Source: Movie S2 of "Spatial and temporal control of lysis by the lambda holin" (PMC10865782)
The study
The authors use time-lapse phase-contrast and fluorescence microscopy of single Escherichia coli cells to study what sets cell morphology at the end of the phage lambda infection cycle. Three kinds of lysis protein act on the envelope: the holin (inner membrane), the endolysin R (peptidoglycan cell wall) and the spanins (outer membrane). Normally R builds up in the cytoplasm and needs the holin to reach the wall.

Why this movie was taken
E. coli K-12 MG1655 cells carry plasmid pSec-R, in which R is fused to the PhoA signal sequence, so that it is exported to the periplasm without the holin. Expression was induced with 0.4% arabinose. Whether these cells also carry a lambda prophage lacking the holin and endolysin genes is not clear from the caption. Single phase-contrast panel, no fluorescent marker; cells look dark on grey. Live imaging on a slide kept at 37°C. The printed counter runs from 0 to 385, one count per frame; no unit is printed, but it is probably seconds. Scale bar 2 µm.

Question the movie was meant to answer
When endolysin reaches the periplasm without the holin, what happens to cell shape, if anything, and is any part of the cell affected differently from the rest?

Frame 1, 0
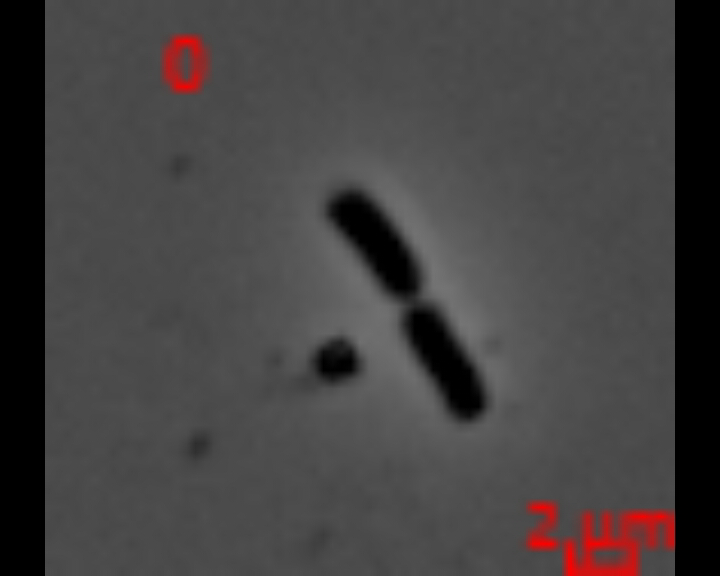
These two E. coli cells still hold their rod shape, so their peptidoglycan walls are bearing turgor and any exported endolysin has not yet weakened them visibly. The wall is a thin mesh of glycan strands cross-linked by peptides, lying in the periplasm between the inner and outer membranes. Without its constraint, turgor would push the cell toward a sphere, although in other work the outer membrane has also been shown to carry load.

R, a transglycosylase, cuts the glycan strands. It normally waits in the cytoplasm until the holin opens the inner membrane. Here the PhoA signal sequence should send it through the Sec pathway, leaving the inner membrane without holin lesions. The experiment therefore asks what wall cutting alone does to shape, and whether poles, side wall or division site give way first.

Each cell is roughly 3.5 µm long and 1 µm wide, with smooth sides and rounded poles. Both are uniformly phase-dark, meaning they retain their dense cytoplasm and have not lysed. They meet end to end at a narrow junction, probably as sisters at or just after division; phase contrast cannot show whether their envelopes are fully separate. The compact dark body beside them could be an already rounded cell, a rod seen end-on or a remnant, and this frame cannot decide.

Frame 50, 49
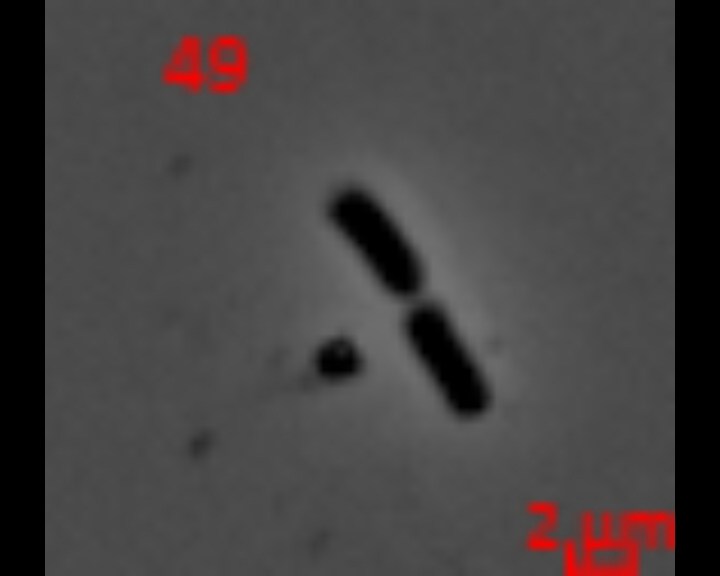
Both rods are already shortening, so the envelope is giving up length even though each cell still looks like an intact rod. The cell farther from the compact body goes from about 3.5 to 3.4 µm, and its neighbour loses slightly more, roughly 5%. The compact body keeps its size, which makes a focus change an unlikely cause. A healthy cell doubling every 20 to 30 minutes would have gained 2 to 3% if the counts are seconds, so these cells are not elongating normally.

The narrow gap between the cells widens as the farther cell's junction-side pole draws back. No pole or side wall balloons, the overall width hardly changes, and both cells stay evenly phase-dark, so neither has lost its bulk cytoplasm.

Exported R may already be cutting glycan strands, letting the rod begin to shorten before any obvious bulge. Falling turgor is an alternative: in other work, removing turgor also shortens the E. coli wall by roughly a tenth (PMC8418109). Slight tilting of the rods off the slide would look similar. Nothing here reports R, turgor or tilt.

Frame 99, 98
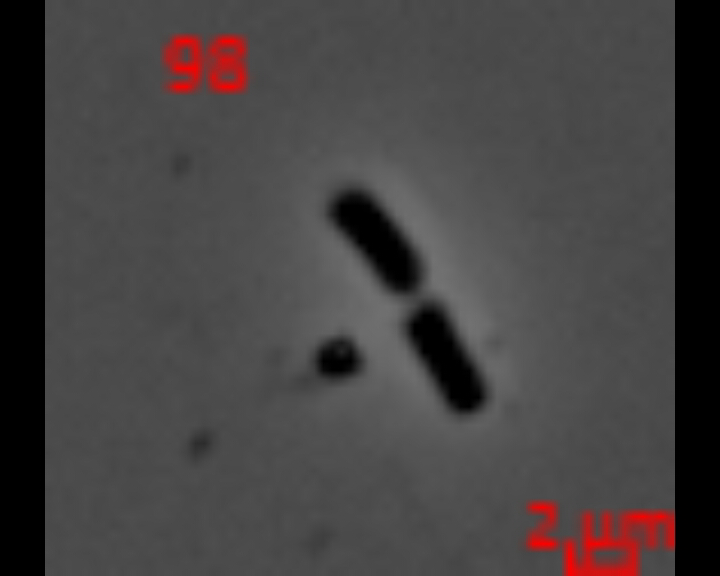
Both rods keep shortening at about the same steady pace, so the envelope is yielding gradually and without a local blowout. By clock 98 the cell farther from the compact body has lost about 6% of its starting length and its neighbour about 9%. Both are now close to 3.3 µm, where growth at a 20 to 30 minute doubling time would have added 4 to 6% if the counts are seconds.

The midbody barely changes width, but the junction-side poles become blunter, most clearly in the neighbour, and the gap between the cells is about twice as wide as at the start. Shortening with slight broadening fits turgor acting on a wall whose cut glycan strands no longer hold its girth fully. Pure loss of turgor would shorten the cell without broadening it. The broadening is only a few hundredths of a micrometre averaged along the cell, and overlapping halos at the junction affect it, so the choice between the two is not firm.

Both cells stay phase-dark, with no balloon at a pole or along the side wall, and the compact body is unchanged.

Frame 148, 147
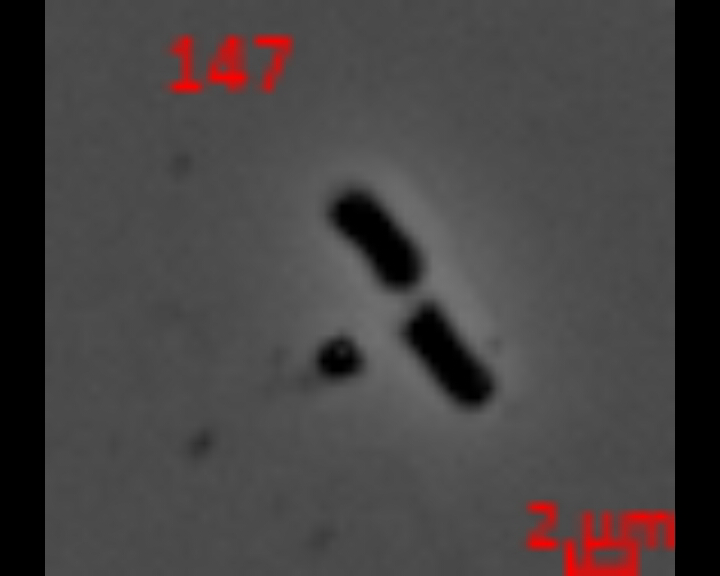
The cell farther from the compact body now loses its regular rod outline, most clearly in its junction-side half, while both cells go on shortening. It is a nearly straight rod until about clock 131. By 139 the junction-side end is about a tenth broader while the midbody keeps its width, so the side wall facing the compact body shows a shallow inward curve; both persist at 147, when the cell is about 3.15 µm long. Locally cut glycan strands would let turgor round out one end while stiffer wall at midbody stays narrow. Slight bending from uneven wall damage could give a similar outline; a new division constriction is less likely, being one-sided and this fast. If the cells are sisters, this is the new pole, though why it would go first is unclear.

The other cell swings about the junction, one way by 114 and back past its starting angle by 147, so the two are not rigidly joined. It too is down to about 3.15 µm, its shortening is slowing, and its junction-side end has become blunt and oblique. Both cells stay phase-dark, so neither has lysed.

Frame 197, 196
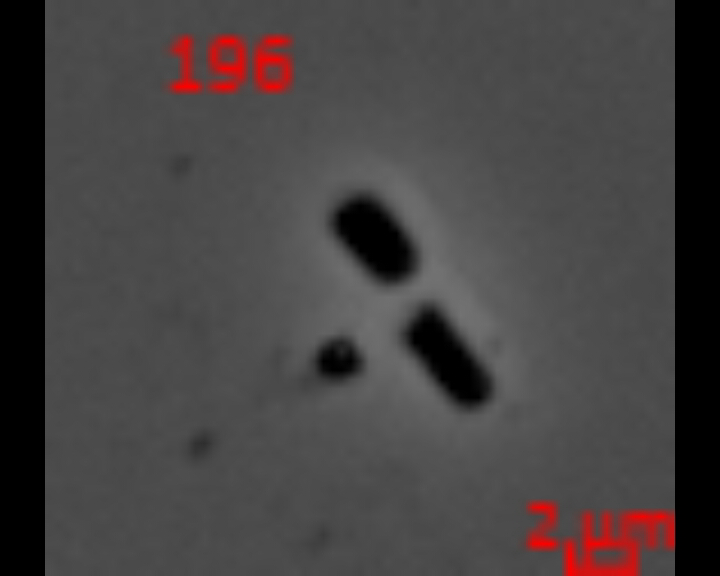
The cell farther from the compact body is now clearly losing its rod shape, as turgor widens a wall that no longer holds its girth. It shortens by about a sixth, from 3.15 to 2.65 µm, and its midbody becomes almost a third wider. Change is slow until about clock 172, then several times faster up to 196. The inward curve on its side fills out by 188 and the far pole broadens too, so the broad junction-side end was only the onset: the weakness involves most of the cell body.

R in the periplasm, cutting glycan strands along the side wall, would explain this, since those strands run mostly around the girth. The smooth outline shows no local blowout, and the cell stays phase-dark, so its bulk contents are held while the wall gives way.

Its shrinking pole opens the gap to its neighbour, which remains a rod of just over 3 µm. The neighbour does bow slightly, with a shallow inward curve on the side away from the compact body that is deepest near 165 and gone by 196. This resembles the irregular stage the farther cell passed through first. Unequal expression or export of R could explain the delay, but neither is measured here.

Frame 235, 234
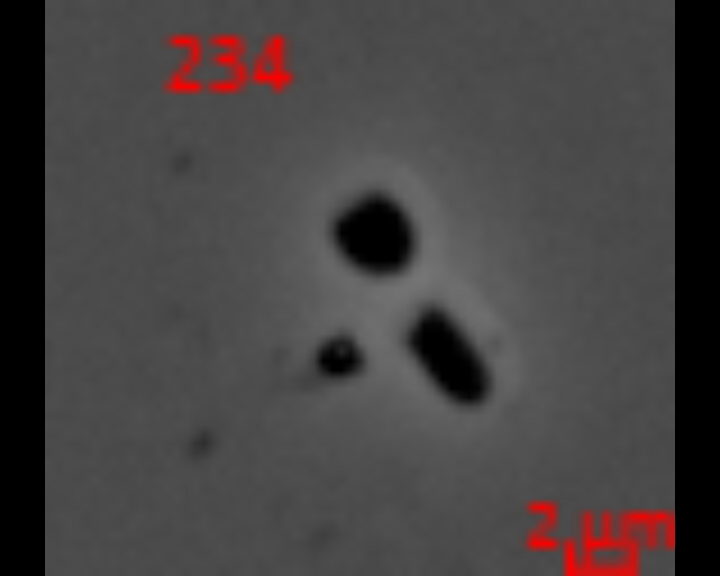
The cell farther from the compact body almost completes its change from rod to sphere, because its wall can no longer impose a preferred axis on turgor. Its sides bow outward through clock 209 to 221, and by 234 it measures about 2.2 by 1.95 µm. This rounding is continuous, without a bleb or burst, which fits exported R cutting glycan strands along most of the side wall. The cell stays phase-dark, so its bulk cytoplasm has not escaped.

The rounding is not quite even: the pole away from the junction keeps a flatter, angular face while the rest curves smoothly. In other work, polar wall receives little new peptidoglycan compared with the side wall (PMC8042023), so this cap is perhaps also degraded more slowly, though a local attachment could flatten it too.

The neighbour now enters the same rapid phase. After creeping down to about 3.05 µm by 196, it shortens faster from roughly 210 to 220 and reaches 2.8 µm by 234, thickening mostly through its middle and far half while its junction-side end stays narrow and oblique. Its lag suggests the same process reaching threshold later, perhaps from less periplasmic R.

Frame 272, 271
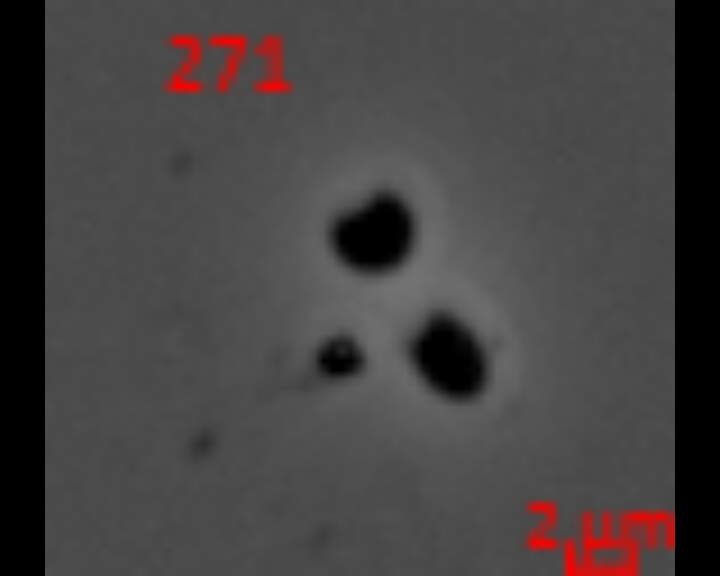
The farther cell stays rounded but develops a local inward dent, while its neighbour follows it from rod toward sphere. The dent forms in the flat face at the pole away from the junction: it is barely concave by 246, clear by 252 and slightly deeper by 271, while the opposite side stays smoothly round. Slower degradation of an inert polar cap could explain flatness, but turgor should push even a stiff cap outward, so my earlier explanation is incomplete. The envelope may be swelling around a held patch, a cap may be buckling as turgor falls, or the cytoplasm may be withdrawing beneath a pale, widened periplasm. Phase contrast cannot separate these.

The neighbour shortens by roughly 15% and widens by about a quarter, becoming egg-shaped with its narrower end at the junction. This repeat supports loss of the side wall's restraint on girth as the shared cause. Both cells remain phase-dark, so altered shape still precedes any lysis.

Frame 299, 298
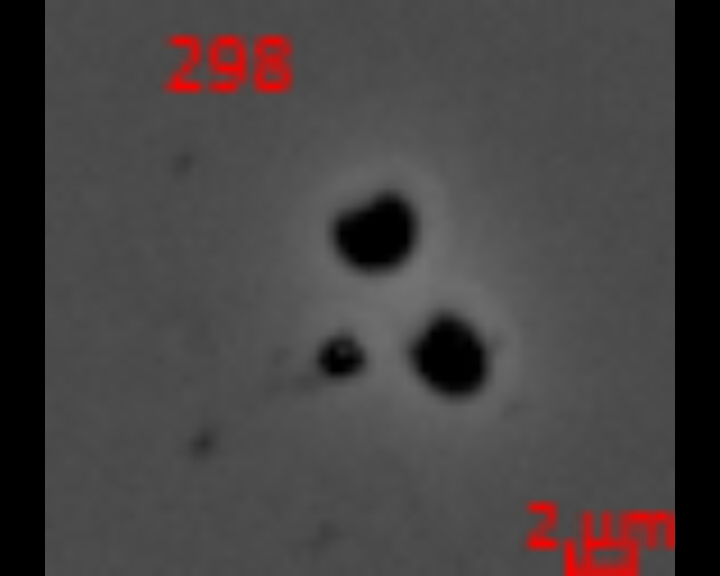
The neighbour continues from egg shape toward sphere as its wall loses the ability to keep turgor from widening the cell. Its long axis falls by about 6% while its width grows by about 8%, fastest up to clock 285 and slower after, taking length to width from about 1.4 to 1.2. Shortening together with widening indicates lost directional restraint rather than simple swelling. R cutting glycan strands along the side wall would explain it. The end that faced the junction is still slightly narrower, with a flattened, oblique face, so this cell has not fully caught up.

The farther cell has largely stopped changing: it stays about 2.2 by 1.85 µm, and its polar dent persists, perhaps slightly shallower. A dent that does not deepen argues against ongoing turgor collapse or cytoplasmic withdrawal, and fits better with a stiffer residual patch of wall or a point of attachment, though neither is shown. The neighbour's flat face is not clearly indented.

Both cells stay phase-dark, so lost wall shape has still not become lysis.

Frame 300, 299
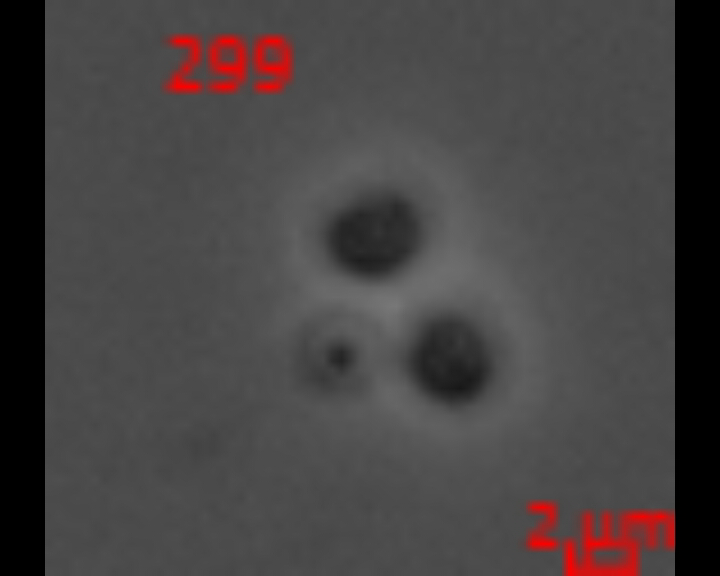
Neither spheroidal cell shows a real biological change over this single count: both keep their positions and nearly the same outlines, so the weakened envelopes still enclose a cell body. Both suddenly look paler, but this is almost certainly a focus shift, because the compact body and the nearby specks blur or fade in the same frame. Lysis would instead empty each cell separately, leaving a pale ghost, and would not alter unrelated particles.

Interior darkness therefore cannot be compared directly with earlier frames, and a small loss of cytoplasm at this moment could not be excluded. The farther cell's polar dent looks shallower, but blur could hide it or the new focal plane could miss it, so this is not evidence that turgor has pushed the patch outward. The compact body breaks into a dark centre with a faint ring, as a small out-of-focus object would; its identity stays open.

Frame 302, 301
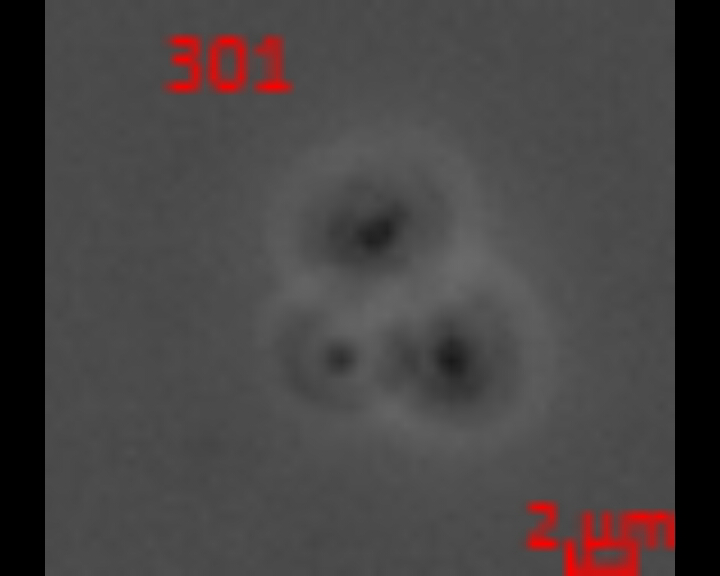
Neither cell shows a change in shape or integrity that can be trusted here: both spheroids hold their outlines through clock 300, then fade into small dark cores with broad pale surrounds at 301. The focus has moved again, because the compact body's ring widens and its centre softens in the same frame. Lysis of both cells within one count would be a striking coincidence, given that the neighbour rounded up well after the farther cell, and it would not explain the change in the third object.

The dark cores therefore should not be read as condensed cytoplasm, nor the surrounds as swollen periplasm or spilled contents. The farther cell's core is elongated and off-centre, perhaps because its dented body blurs unevenly, but this plane cannot show whether the dent persists. Both cores stay where the cells were, so neither cell has visibly moved away. Whether the membranes still retain the cytoplasm must wait for a sharper view.

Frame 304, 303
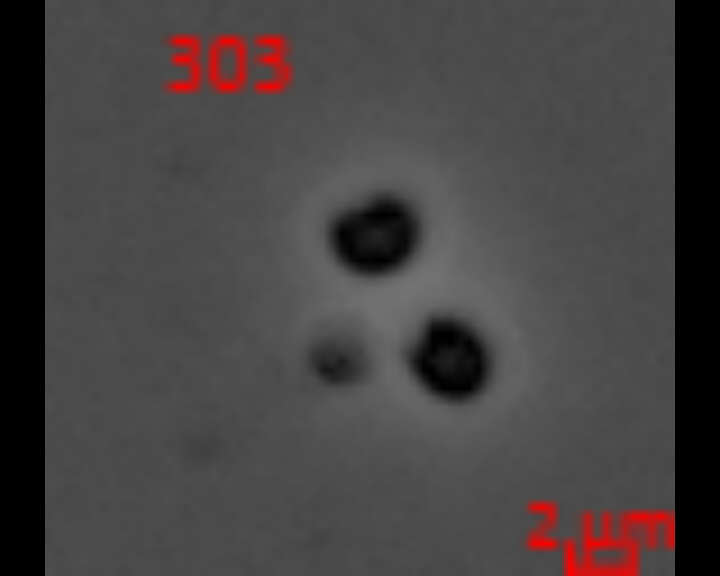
Both spheroidal cells still hold a dense cytoplasm, so walls too weak to keep a rod shape have not yet led to lysis. As focus returns by clock 303, both bodies are strongly phase-dark again at about their former size, confirming that the pale surrounds at 301 were optical and not spilled contents or swollen periplasm. The slightly lighter centres are probably optical too.

The farther cell's polar dent is still there, so its shallower look at 299 was blur. The neighbour shows a flattened, slightly angular face at its narrower, junction-side end, while the rest is smoothly round. This face is not new: the same end was already blunt and oblique while the cell was a rod, around 147, and has stayed so through rounding. Both cells thus keep one end that resists rounding, which favours a local patch of stiffer wall, perhaps less digested polar peptidoglycan, though attachment or an uneven envelope could do the same. The two patches are at opposite ends relative to the junction, so they do not both mark the presumed new pole.

The compact body stays grey and diffuse, either at another depth or less dense.

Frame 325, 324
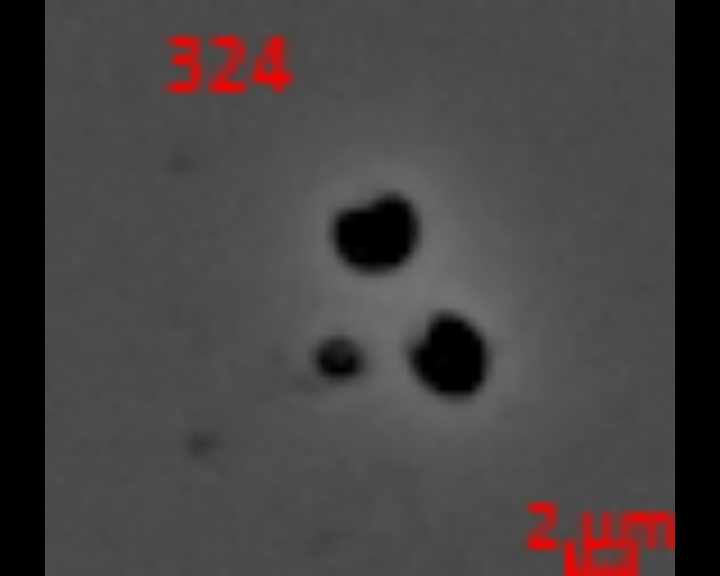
Both cells persist as rounded, intact bodies: their walls no longer impose a rod, yet the envelopes still retain the bulk cytoplasm. Focus is sharp again by clock 306, and both are evenly and strongly phase-dark through 324, so the lighter centres at 303 were optical. Neither blebs or fades, although contrast this dark could hide a small leak.

The farther cell keeps its size and its polar dent. The neighbour still rounds slowly, widening by about 3%, and remains slightly longer than wide. Its flat junction-side face is now shallowly concave, about as deep as the farther cell's dent, at roughly 0.1 µm. Both indentations look deeper than before the blur, but the focal plane has probably shifted slightly, since both cells also look a few percent larger and the compact body smaller and greyer. The deepening is therefore not secure; the flattened faces themselves are.

Two lasting indentations suggest that part of each envelope resists rounding after the side wall has given way, probably residual stiff peptidoglycan at a pole. Both faces point the same way, however, so a shared external cause such as surface contact is not excluded.

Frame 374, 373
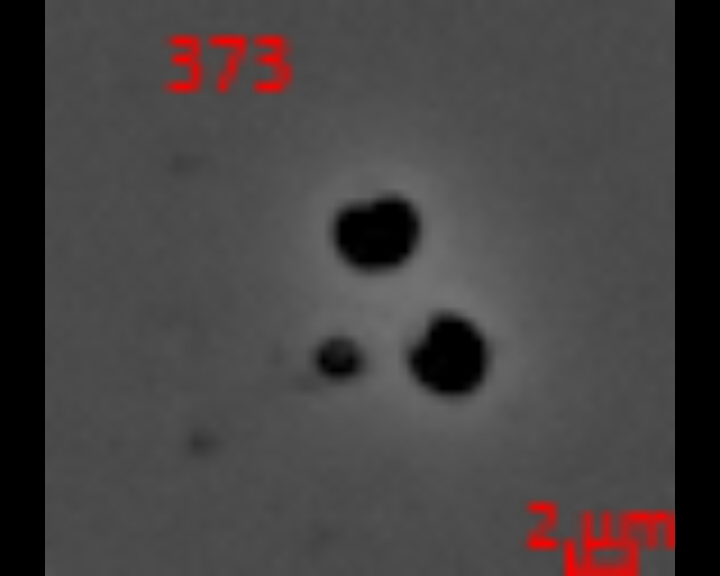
Both cells have nearly reached a stable endpoint: their walls no longer set a rod shape, yet their envelopes still hold the cytoplasm. The neighbour slowly loses part of its remaining elongation, its length to width falling from about 1.15 to 1.1, and then stops changing from about clock 350, while its junction-side face stays shallowly concave. The farther cell keeps its size; its dent may become slightly shallower, but this is near the resolution limit.

Neither cell bursts or pales, roughly 140 counts after the farther cell rounded. The outer membrane probably holds the cell body once the wall is cut. In other work, lambda-infected cells lacking spanins also stop as intact spheres bounded by the outer membrane (PMC5295617), and added magnesium is used to stabilise that membrane after wall degradation (PMC9239132), but spanin status and magnesium are unknown here. The lasting dents show that rounding was uneven, and residual polar peptidoglycan remains a plausible cause; without a wall label, attachment to the surface cannot be excluded.

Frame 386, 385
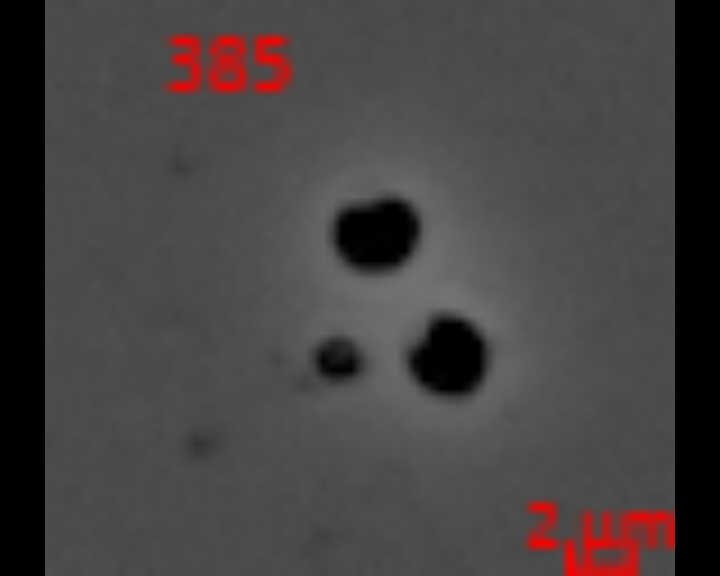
Neither cell visibly changes over these last 12 counts: both keep their rounded outlines, polar indentations and strong phase-dark interiors, with no swelling, bleb or burst. The neighbour's slow rounding has therefore stopped, within what these frames can resolve, and the envelopes still hold the bulk of the contents. Phase darkness does not show that the inner membrane is intact: in other work, E. coli can lose cytoplasmic GFP and stay phase-dark (PMC3869158).

Across the movie, periplasmic R without the holin fits loss of rod shape by gradual failure of the side wall's restraint, beginning as slow shortening of both rods and then running quickly at different times in the two cells, without visible lysis. The outer membrane probably carries the remaining load. The one part that differs is a flattened, indented end on each cell, concave for about 140 counts in the farther one. Less-digested polar peptidoglycan would explain it, but a wall label is needed to exclude surface attachment, and an uninduced control to tie the rounding to R.

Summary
The peptidoglycan wall makes *E. coli* a rod by resisting turgor more strongly around its girth than along its length. R exported to the periplasm should cut the wall's glycan strands while leaving the inner membrane free of holin lesions. Both cells keep a rod outline through about clock 131, but they shorten steadily from the start, from about 3.5 to just under 3.2 µm, so the envelope is yielding long before it looks deformed. The cell farther from the compact body broadens at its junction-side end by 139, then shortens and widens much faster from about 175 and is about 2.2 by 1.95 µm at 234. Its neighbour bows slightly around 165, enters the same rapid phase from about 215 and is close to round by 298, with slow rounding until about 350. The farther cell's flat outer end becomes dented from 246. The neighbour's junction-side end is blunt and oblique from about 147 and looks concave from 306. The brief paling at 299 to 303 is loss of focus. Both cells remain phase-dark at 385, so neither has visibly lysed; the outer membrane probably helps hold them.

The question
The movie answers this partly. It clearly shows that cells carrying exported R go from rods (clocks 0 and 147) to rounded, phase-dark bodies (298 and 385) without visible bursting. Wall cutting explains this well, but no uninduced control is shown and the prophage and spanin status is unclear. Neither cell balloons at a pole ahead of the rest. In the same paper's blocked-lysis movie, one pole balloons first and the rod becomes a sphere within about 20 counts; here the rapid phase alone takes 60 or more, though neither counter prints its unit. One region does differ: each cell ends with a single flattened, indented end that does not round with the rest, seen at 252 to 298 and 385 in the farther cell and at 306 to 385 in the neighbour. Less-digested polar wall is plausible. The movie cannot show that, because no wall marker is present and attachment to the slide could also hold one side.

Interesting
First, both indentations face the same way, although one lies at the outer end and the other at the junction-side end. They could be residual polar wall, a local retreat of the cytoplasm, or a shared attachment. I am confident the flattened ends exist, but less sure how deep they are, because depth changes with focus, and not sure of the cause. Labelling peptidoglycan and both membranes, and comparing many cell orientations, would separate these.

Second, both rods lose 6 to 9% of their length in the first 98 counts with little change in width, when growing cells should lengthen. Early wall cutting, falling turgor or a slight tilt could each do this. I am confident of the shortening, since the compact body keeps its size, but not of the reason. A turgor or membrane-potential reporter with an uninduced control would test it.

Third, each cell's projected area falls by less than a tenth as it rounds. A true sphere of that area would hold perhaps one and a half times the rod's volume with only slightly more surface, implying water uptake into a largely conserved envelope; a flattened cell would not need this. Confidence is low, because blur affects width and saturated darkness hides dilution. Three-dimensional membrane imaging or quantitative phase would test it.

Fourth, the two probable sisters convert about 50 counts apart. This suggests a threshold reached at different times, with moderate confidence from one pair. Tagged R, followed in many sister pairs, would show whether its level predicts onset.

